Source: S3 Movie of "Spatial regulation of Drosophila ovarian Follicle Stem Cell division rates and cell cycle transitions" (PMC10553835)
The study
The authors use live and fixed imaging of the adult Drosophila ovary to study how follicle stem cells (FSCs) divide and behave according to their position in the germarium. FSCs lie in three rings: layer 1 is the most posterior, next to the follicle cells; layers 2 and 3 are further anterior, next to the escort cells.

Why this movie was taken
To track individual FSCs in a dissected, living germarium embedded in Matrigel. Flies made H2B-RFP (red, stable histone label, act>GAL4 with temperature-sensitive GAL80) at 29C, then spent 21 days at 18C, which stops new synthesis, so the label is diluted as cells divide. ubi-GFP (green) marks all nuclei; the flies also carry UAS-GFP. Layers were assigned at the start from red intensity: most layer 1 cells are very weak, layers 2 and 3 stronger. Blue (cyan) arrow: a cell starting in layer 1; white arrow: a cell starting in layer 2. Anterior is probably left. Single panel, one frame every 5 min, clock in hours:min, 00:00 to 08:00. No scale bar in the frames.

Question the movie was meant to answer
What happens to the positions of individual FSCs over several hours?

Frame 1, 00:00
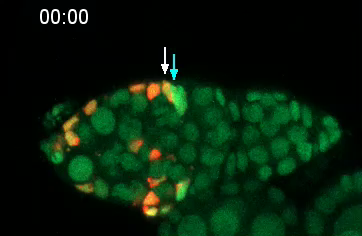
The Drosophila germarium makes egg chambers by passing germline cysts from quiescent escort cells to dividing follicle cells, and follicle stem cells (FSCs) sit at that handover. Other work shows that FSCs supply both sides: layer 1 gives rise to follicle cells posteriorly, while the anterior layers give rise to escort cells. Stem cells are maintained as a population, so a cell's position probably biases both its division rate and its fate. This movie asks whether individual FSCs hold their positions over hours.

After 21 days without new H2B-RFP synthesis, retained label reads out division history. Escort cells along the anterior wall still carry strong RFP, as expected of cells that rarely divide, whereas posterior follicle cells show only ubi-GFP, having diluted the histone through repeated divisions. The large, round germline nuclei also lack visible RFP, through dilution or because the driver works poorly there.

The two tracked FSCs lie against each other at the germarium wall, on the boundary between these territories. The layer 2 cell keeps intermediate RFP, while its layer 1 neighbour, just posterior, has almost none, consistent with more past divisions. Both nuclei are elongated and point inward. One frame cannot yet show whether either is moving.

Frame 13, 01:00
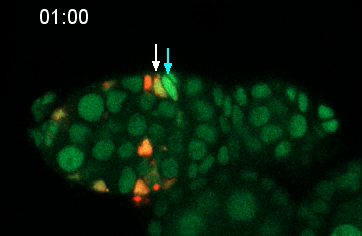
The two FSCs hold their anterior-posterior order through this first hour: the RFP-retaining layer 2 cell stays between its strongly labelled anterior neighbour and the RFP-poor layer 1 cell. About half of their anterior shift is shared by the rest of the germarium, so it reflects the tissue moving as a whole. The remainder brings both cells slightly closer to the strongly labelled neighbour, so the row packs more tightly without either cell changing layer.

The cells do jostle locally. Their nuclei separate slightly by 00:10, then the layer 2 nucleus reaches deeper inward and partly overlaps its neighbour around 00:30 to 00:50. By 01:00 they lie side by side again, with the layer 1 nucleus reaching deeper. Such reversible sliding suggests flexible contacts, perhaps driven by protrusive or cortical activity or by pushing from germline cysts, although small focus changes could contribute. Neither tracked nucleus divides visibly.

Escort cell nuclei that fade or reappear along the wall are probably passing through the focal plane, since H2B-RFP cannot dilute without division.

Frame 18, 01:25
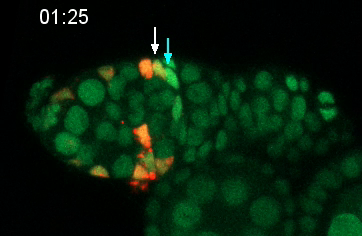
The two FSCs keep their layers for another 25 minutes: the layer 2 cell remains wedged between its strongly labelled anterior neighbour and the RFP-poor layer 1 cell. The layer 1 nucleus sits deeper at 01:10, returns level by 01:15, then lies deeper again by 01:25, with another RFP-poor nucleus beside it at the wall. This supports local sliding without exchange of places; the outward displacement at 01:25 is shared by the whole germarium.

Further inward, a slender nucleus with weak RFP becomes clearer from 01:05, nearly in line with the layer 1 cell. It probably belongs to a somatic cell squeezed between cysts, coming into focus rather than newly arriving.

Near the opposite wall, small RFP-rich, GFP-poor particles shift around labelled cells. They are too small for intact nuclei, so may be lysosomal material, where acid-resistant RFP outlasts GFP, or dead-cell fragments.

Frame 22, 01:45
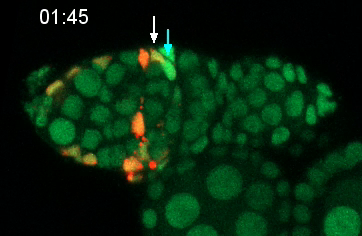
The FSCs still keep their order. From 01:30 to 01:40 the layer 1 nucleus lies level with its layer 2 neighbour, and surrounding nuclei change little, so the two cells probably hold stable contact there. At 01:45 the layer 1 nucleus looks deeper again, beside a third RFP-poor nucleus at the wall, while the layer 2 nucleus slants along it and away from its strongly labelled anterior neighbour. Germline, escort and follicle nuclei change together at that step, indicating a new focal plane. Some of the sliding I described earlier may therefore be different depths through tilted, overlapping nuclei.

An RFP-rich particle beside the strongly labelled inner nucleus separates from it toward the anterior between 01:30 and 01:40. At 01:45 other particles line up at both ends of that nucleus. Escort cells are known to extend thin processes between cysts, so these may be lysosomes or phagosomes carried in such processes, though extracellular debris trapped between cysts remains possible.

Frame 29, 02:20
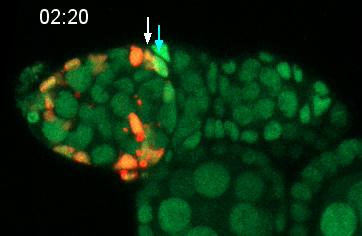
The two FSCs remain neighbours in the same anterior-posterior order: the layer 2 cell lies between its strongly labelled neighbour and the RFP-poor layer 1 cell throughout. Their nuclei overlap more closely around 02:00 to 02:10. The layer 1 nucleus then extends deeper at 02:15 and shortens again by 02:20, so this is reversible and gives no sign of a layer change or division. Escort nuclei around the anterior wall change with it, so shifts in depth probably explain part of this.

The slender, faintly RFP-positive nucleus further inward is clearer from 01:55, aligned with the layer 1 cell along the posterior edge of the labelled territory. It may be another somatic cell on the FSC-follicle cell border.

The strongly labelled inner nucleus tilts obliquely by 02:10, then becomes steeper again by 02:20, while RFP-rich particles rearrange around it. Shifting cysts may deform this probable escort cell, or its own cytoskeleton may turn the nucleus.

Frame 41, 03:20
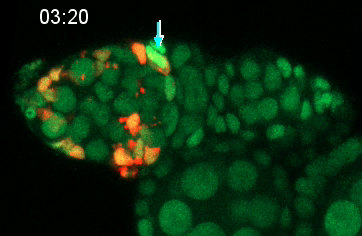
The two FSCs are now changing places, the first sign here that a cell does not keep its layer. At 02:20 the RFP-retaining layer 2 nucleus still separates the strongly labelled anterior neighbour from the RFP-poor layer 1 nucleus. The two overlap increasingly from 02:30 to 03:00. By 03:10 RFP lies mainly along the deep, posterior edge of the pair, and at 03:20 the layer 1 nucleus directly borders the strongly labelled cell.

Both cells contribute: the layer 2 nucleus slides about half a nuclear width posteriorly beneath its neighbour, while the layer 1 nucleus shifts a little anteriorly. The germarium itself barely drifts and the third RFP-poor nucleus stays outside the pair at the wall, so a focus change alone is unlikely, though overlap in depth blurs the boundary. Neither cell visibly divides, so this is rearrangement, probably through remodelled adhesions and active crawling or pushing from cysts. The contact I called stable was therefore temporary. The overlap is still too close to call a completed layer change.

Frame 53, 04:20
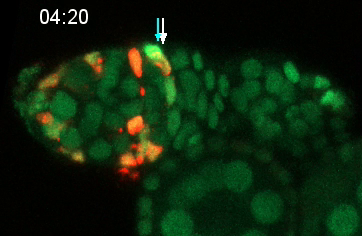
The two FSCs have now reversed their order: the RFP-poor cell that began in layer 1 lies anterior, beside the strongly labelled cell, and the RFP-retaining layer 2 cell lies posterior and deeper, nearest the follicle cells. The layer 2 nucleus finishes a shift of about one nuclear width by 03:35, then holds. From 03:30 to 04:00 the nuclei overlap heavily, with RFP along the posterior, deep side. The third RFP-poor nucleus still lies separately at the wall at 03:50, posterior to the lengthening layer 1 nucleus. It carries similarly little RFP, so the layer 1 cell's identity now rests on continuity rather than label. Neither tracked cell visibly divides. The strongly labelled neighbour becomes slimmer, partly with a depth shift at 04:10.

In the anterior germline, one large nucleus loses its outline between 03:35 and 03:40 while its neighbours stay sharp, and GFP fills a cell-sized round area that persists to 04:20. This fits nuclear envelope breakdown in a germline stem cell or cystoblast. Germline stem cells elsewhere take about 17 minutes from envelope breach to telophase (PMC8489027), so this division would be slow or stalled; cell damage is also possible.

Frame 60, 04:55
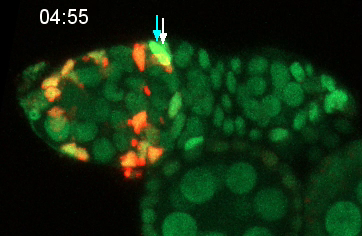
The reversed order lasts for another 35 minutes, so the swap is more than a momentary slide. The cell that began in layer 1 stays anterior, beside the strongly labelled cell, and the RFP-retaining cell that began in layer 2 remains at the posterior, deep end of the pair. The layer 1 nucleus is compact at 04:25, but from 04:30 it lies elongated over its neighbour. The focal plane changes at that same step, so the closer overlap may reflect depth as much as movement. Neither cell visibly divides.

The slender, RFP-poor nucleus further inward separates from the pair by 04:25, before that change, then holds its place; it probably slid deeper along the cyst boundary.

In the anterior germline, a smaller nucleus appears from 04:25 to 04:30 where the first had dispersed, possibly a daughter nucleus re-forming. Just beside it, a second large nucleus loses its outline between 04:30 and 04:35 and leaves a cell-sized area of diffuse GFP, while the brighter nucleus next to it stays sharp. Single germline cells therefore seem to lose their nuclear boundary in turn, as expected if they enter mitosis separately, though the chromosomes are not labelled.

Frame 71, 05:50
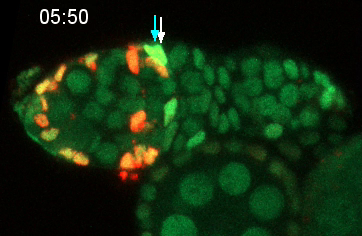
The two FSCs stay paired, but their arrangement is turning from front-to-back toward outside-to-inside. Until about 05:25 the RFP-poor cell that began in layer 1 lies anterior, with its RFP-retaining partner at the posterior, deep end. From 05:30 the RFP-poor signal broadens into a wedge against the wall, and by 05:50 the layer 2 nucleus lies along its inner side and reaches slightly further forward. At 05:10 to 05:15 the third RFP-poor nucleus shows again, at the wall just posterior to the layer 1 nucleus, so the wedge probably contains both nuclei. The layer 2 nucleus keeps nearly the same distance from the strongly labelled cell, so the stacking is more a rearrangement of the outer nuclei than a reversal of the swap. Neither tracked cell visibly divides.

At the anterior end, the brightest germline nucleus dims at 05:20 and is gone by 05:30, leaving diffuse GFP and exposing labelled escort nuclei against the wall. Other nuclei nearby stay sharp, so this is probably a third germline cell losing its nuclear boundary, with some depth change around 05:25. The inner somatic nucleus keeps its place along the cyst boundary.

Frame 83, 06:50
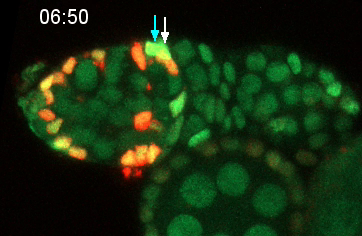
The two FSCs are settling back into a front-to-back arrangement, still in the swapped order, so the outside-to-inside stacking I described at 05:50 was temporary. The RFP-poor cell that began in layer 1 gradually flattens along the wall from about 06:10 and extends toward the strongly labelled cell, almost touching it by 06:50. The RFP-retaining cell that began in layer 2 loses part of its forward reach and runs to a deep, posterior tip beside the follicle cell territory. Some overlap remains. Surrounding nuclei largely keep their relative places, apart from a shared posterior drift, and the change builds over several frames, so it is probably real sliding. Neither cell visibly divides. The reversed order has now lasted more than two and a half hours since the nuclei became distinct at 04:10, favouring a layer exchange over brief jostling.

Follicle nuclei of the adjacent egg chamber are gaining faint RFP, while the large germline nuclei beside them gain much less. Somatic cells may be making H2B-RFP again, so low RFP becomes a less pure record of past divisions. The strongly labelled FSC neighbour tilts its inner end posteriorly, perhaps because the same cyst is deforming all three cells.

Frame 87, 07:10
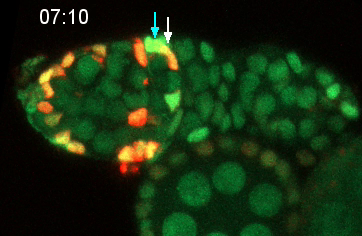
The two FSCs keep their swapped order and become easier to tell apart. The RFP-poor cell that began in layer 1 now abuts the strongly labelled anterior cell, and the RFP-retaining cell that began in layer 2 narrows by 07:05 to 07:10 into an arc from the wall around the back of the adjacent cyst. Follicle nuclei change with focus by 07:10, so depth may add to this, but the order does not depend on it. The layer 2 nucleus is probably moulded as its cell spreads over the cyst. Neither cell visibly divides.

Further inward, the RFP-poor somatic nucleus on the same boundary turns from slender to triangular at 07:10, in step with the focus change, so it may not have reshaped.

The RFP-rich particle between cysts persists, and a faint GFP-positive line at 07:10 runs from near the strongly labelled nucleus toward it. If UAS-GFP fills cytoplasm here, this weakly supports an escort process rather than loose debris.

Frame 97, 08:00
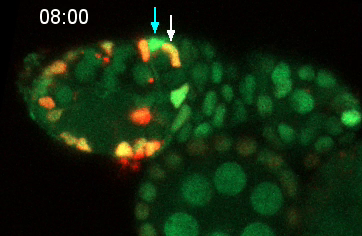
The two FSCs end the movie with their order reversed. At 08:00, after a last depth change, the cell that began in layer 1 appears as a compact wedge against the strongly labelled anterior cell, and the RFP-retaining cell that began in layer 2 curves around the back of the cyst, nearest the follicle cells. The order survives repeated focus changes and has lasted nearly four hours, with no visible division. FSC positions are therefore dynamic: neighbours can exchange places in both directions, which could alter the signals each receives, though this movie does not show their eventual fates.

In the central germline, several round nuclei lose their outlines together, mainly between 07:20 and 07:25, leaving diffuse GFP. The RFP-rich particle and inner somatic nucleus stay in focus at that step, so depth does not explain the loss, and the nuclei remain absent when landmarks refocus at 07:50. Synchronous nuclear envelope breakdown in a dividing cyst fits best, as the earlier losses were of single nuclei. No daughter nuclei re-form within 35 minutes, so stalled mitosis or cyst degeneration remains possible.

The RFP-rich particle and faint GFP-positive line recur together at 08:00, modestly supporting an escort process.

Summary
The germarium passes germline cysts from quiescent escort cells to dividing follicle cells, with FSCs at the handover. Retained H2B-RFP reports past divisions: escort cells keep strong label, the layer 2 FSC an intermediate level, and the layer 1 FSC and follicle cells almost none. From 00:00 to 02:20 the two tracked FSCs jostled but kept their order, with the layer 2 cell anterior. From about 02:30 they overlapped and exchanged places; by 03:35 the layer 2 nucleus had slid about one nuclear width posteriorly beneath its neighbour, and by 04:10 the two were distinct in reversed order. Around 05:30 to 05:50 the nuclei stacked outside-to-inside, partly because a third RFP-poor nucleus overlapped them, then returned by 06:50 to front-to-back in the swapped order, which held to 08:00. Neither visibly divided, so rearrangement explains the exchange. Active crawling, adhesion remodelling or pushing cysts could drive it; nuclear markers cannot distinguish these. Meanwhile several germline nuclei dispersed, first one at a time and finally as a group.

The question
Individual FSCs can change position within hours, in both directions. This agrees with lineage studies showing that FSCs exchange anterior-posterior locations (PMC7695452). The layer 2 cell's posterior move is the firmest part, because its RFP level sets it apart from both neighbours. The layer 1 cell's anterior move depends on following it past a third nucleus with equally little RFP; that nucleus stays posterior to it at 03:50 and 05:15, which supports the tracking. The frames at 00:00 and 01:45 show the starting order, 04:20 the reversal, and 08:00 its persistence. Overlap around 03:30 to 04:00 and focus changes make the route and exact timing less certain than the outcome. One pair cannot give the frequency of exchange, and the movie does not show whether fates changed.

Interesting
1. Large anterior germline nuclei lose their outlines singly at 03:40, 04:35 and about 05:30, and several central ones together at 07:25, each leaving diffuse GFP while neighbours stay sharp. Mitosis, single in early germ cells and synchronous in a cyst, fits this pattern, and a small nucleus returns near the first site by 04:30. Yet the diffuse phases exceed the roughly 17 minutes from envelope breach to telophase reported for germline stem cells (PMC8489027), so divisions may be stalling in culture, or cells may be degenerating. Confidence is high that the loss is real, low to moderate on its cause. Chromatin and lamin markers, with a caspase dye, would help.

2. Follicle nuclei around the adjacent egg chamber show faint RFP from 04:20. The RFP background of the empty field jumps at that same frame, so the onset may only be when faint signal became visible. Afterwards the follicle nuclei rise about three- to fourfold by the end, but the germline nuclei beside them only about twofold, like the background. This suggests renewed GAL4-driven synthesis in somatic cells, perhaps because imaging is warm enough to weaken GAL80; standard UAS transgenes work poorly in the female germline (PMC5972414). Confidence is moderate. Imaging at 18C with fixed settings, and without the transgene, would test this.

3. RFP-rich particles persist between cysts, one beside a faint GFP-positive line at 07:10 and 08:00. They may be lysosomes or phagosomes in escort processes, perhaps clearing debris. Confidence is low to moderate. Membrane and lysosome markers, or blocking engulfment through Draper, would test this.

